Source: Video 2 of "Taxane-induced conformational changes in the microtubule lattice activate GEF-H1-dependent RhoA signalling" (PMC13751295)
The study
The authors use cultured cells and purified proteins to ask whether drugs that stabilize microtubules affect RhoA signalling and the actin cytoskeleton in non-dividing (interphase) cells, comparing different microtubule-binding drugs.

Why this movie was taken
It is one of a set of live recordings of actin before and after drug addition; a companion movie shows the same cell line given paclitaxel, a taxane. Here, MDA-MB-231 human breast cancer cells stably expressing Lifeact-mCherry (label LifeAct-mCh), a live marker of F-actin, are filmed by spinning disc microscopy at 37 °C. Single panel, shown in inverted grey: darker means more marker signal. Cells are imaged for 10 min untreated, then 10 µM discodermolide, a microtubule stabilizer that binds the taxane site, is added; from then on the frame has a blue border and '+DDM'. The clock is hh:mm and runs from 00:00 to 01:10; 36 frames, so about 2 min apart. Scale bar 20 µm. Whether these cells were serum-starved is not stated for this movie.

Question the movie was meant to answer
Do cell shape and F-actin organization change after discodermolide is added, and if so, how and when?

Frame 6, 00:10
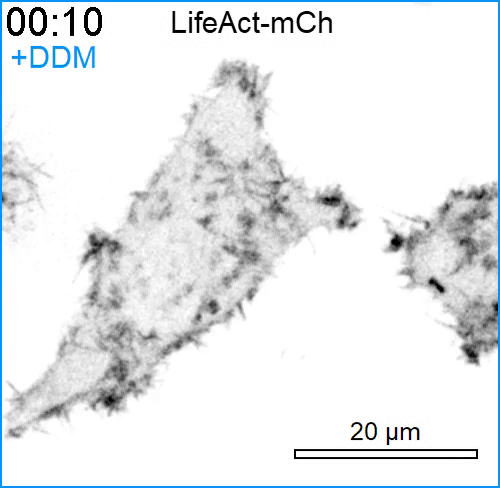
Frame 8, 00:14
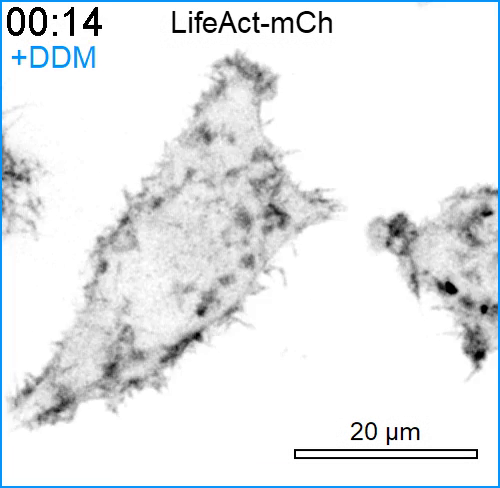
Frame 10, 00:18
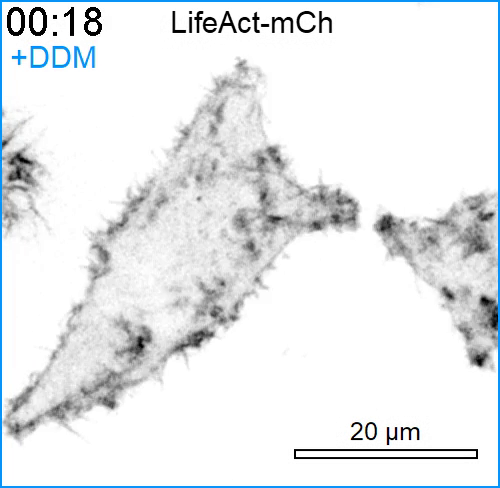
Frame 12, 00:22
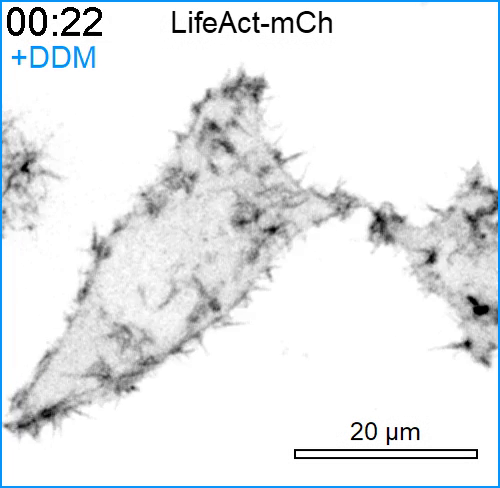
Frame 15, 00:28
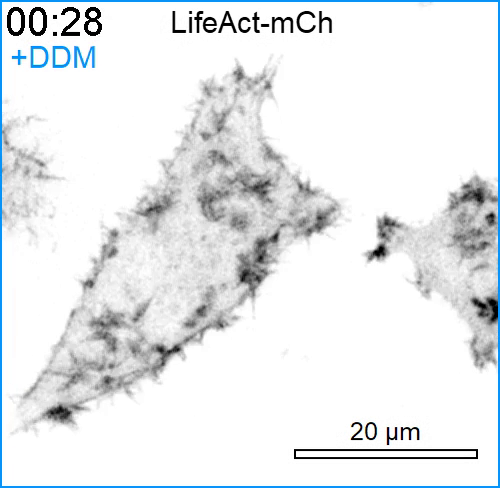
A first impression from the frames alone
No abrupt contraction, rounding or lasting stress fibres in the hour after a taxane-site stabilizer. Seen: after addition the cell keeps its elongated shape and side process and keeps turning over ruffles and spikes. Only a slow, one-sided narrowing occurs, leaving it about 16% smaller in area by my earlier estimate. Known from the companion movie as noted: paclitaxel shrinks a cell of this line by about 40% within minutes. Inference: occupying the taxane site may not be enough to switch on RhoA–myosin. The lattice state each drug induces, or the release of GEF-H1, may differ between drugs. One nearly complete cell cannot settle this.

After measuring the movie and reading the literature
Discodermolide does not make this cell suddenly contract
One breast cancer cell given discodermolide kept its stretched shape and busy actin edge for an hour, whereas one cell of the same line given paclitaxel lost over a third of its area within minutes; the paper itself reports and explains this contrast.

The limits come first. One whole MDA-MB-231 cell was filmed with discodermolide, with no vehicle movie of that line and no view of its microtubules, GEF-H1 or RhoA. Within those limits the absence of abrupt contraction is real. In 1 of 1 measurable cell, area averaged 1.03 of baseline over the first quarter hour of drug and ended at 0.86, narrowing slowly from one flank while length held. I saw no rounding or blebbing.

The measurement can see contraction. The paclitaxel cell of the same line fell to 0.64 or lower, stayed near 0.7 for about a quarter hour, and was back at full area by 40 minutes on the clock as peripheral bundles thickened. Two 1205Lu melanoma cells together shrank to 0.25 with paclitaxel, while vehicle-treated cells stayed at 0.98-1.09.

Two measurements do not fit neatly. The 14% narrowing exceeds the drift in that vehicle movie, although those are different cells and the discodermolide cell changed by 10% before any drug. An index of straight actin ridges rose briefly in the discodermolide cell, about 129 to 331 px, then fell to 188, against a late 506 with paclitaxel. The brief rise begins with a display rescale at drug addition, so I cannot interpret it; 'no lasting bundles of the paclitaxel kind' is as far as I go.

The reader's reason, that site occupancy alone is not enough and that lattice state and GEF-H1 release matter, is supported by other material. In one U2OS movie each, GEF-H1 stayed aligned with microtubules after discodermolide (correlation 0.78, then 0.76-0.78) and lost alignment with paclitaxel (0.75 to 0.61). Source blots show phosphorylated myosin light chain raised by paclitaxel and not by discodermolide in 4 of 4 HT1080 replicates, by eye. The paper reports no RhoA activation, a compacted discodermolide lattice and loss of the paclitaxel response without GEF-H1. Extending this to the filmed cell is inference.

None of it is new. The video's legend states the result, and the authors' reply to reviewers says they added discodermolide experiments to show that it does not activate RhoA. The nearest other paper opened, PMC13559774, covers the paclitaxel arm only in the passages returned. What remains is the slow narrowing in one cell. Area curves from many vehicle- and discodermolide-treated MDA-MB-231 cells would settle whether it is drift or drug. The observation is sound, it is the intended result, and it scores low.

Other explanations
1. Drug not delivered or inactive in this cell: not excluded, no microtubule channel. Against: paper reports DDM curves microtubules and inhibits microtubule elongation (EB1/EB3) in cells; tubulin contrast rises in the U2OS DDM movie (0.148 to 0.185), though similarly with PTX. About 7%.
2. A chance non-responder: only one whole cell. Against: population data in other lines. About 5%.
3. The slow 14% narrowing is itself a weak drug effect. For: it exceeds the drift in the only vehicle movie measured (1205Lu, 0.98-1.09, growing rather than shrinking). Against: different, larger, flatter cells; begins about 20 min or more after drug; one-sided; the cell itself changed by 10% in 8 min before drug. Spontaneous edge remodelling about 70%, drug effect about 30%; undecidable here.
4. Display rescale hiding a contraction: rejected; outline unchanged across it.

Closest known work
PMC13751295 (source, opened): same movie, conclusion and mechanism; nothing of the main claim is left as new. PMC13559774 (opened, passages): paclitaxel causes rapid contraction through GEF-H1 release, RhoA/ROCK and NM2 in cancer cells; same pathway, no discodermolide in the passages returned. PMC13492380 (opened; no match for GEF-H1, discodermolide or RhoA): abstract describes a paclitaxel analogue that stabilizes with a native-like lattice. PMC11471893 (abstract only): Taxol expands lattices in cells. Left over: only the unplotted 14% slow narrowing in one cell.

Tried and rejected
Adaptive threshold for the DDM cell: background box partly over the cell, replaced by fixed threshold. Threshold 24 fragmented in several frames (as low as 0.77). Pixel-variation index jumped at the frame-6 rescale (0.62 to 0.71) and was dropped. Straight-ridge index separates late PTX from late DDM but is noisy and also rises at the rescale; reported as weak. Peer-review text extraction returned nothing, so pages were viewed as images. Searches for discodermolide with GEF-H1, lattice or migration surfaced no earlier report of this contrast.

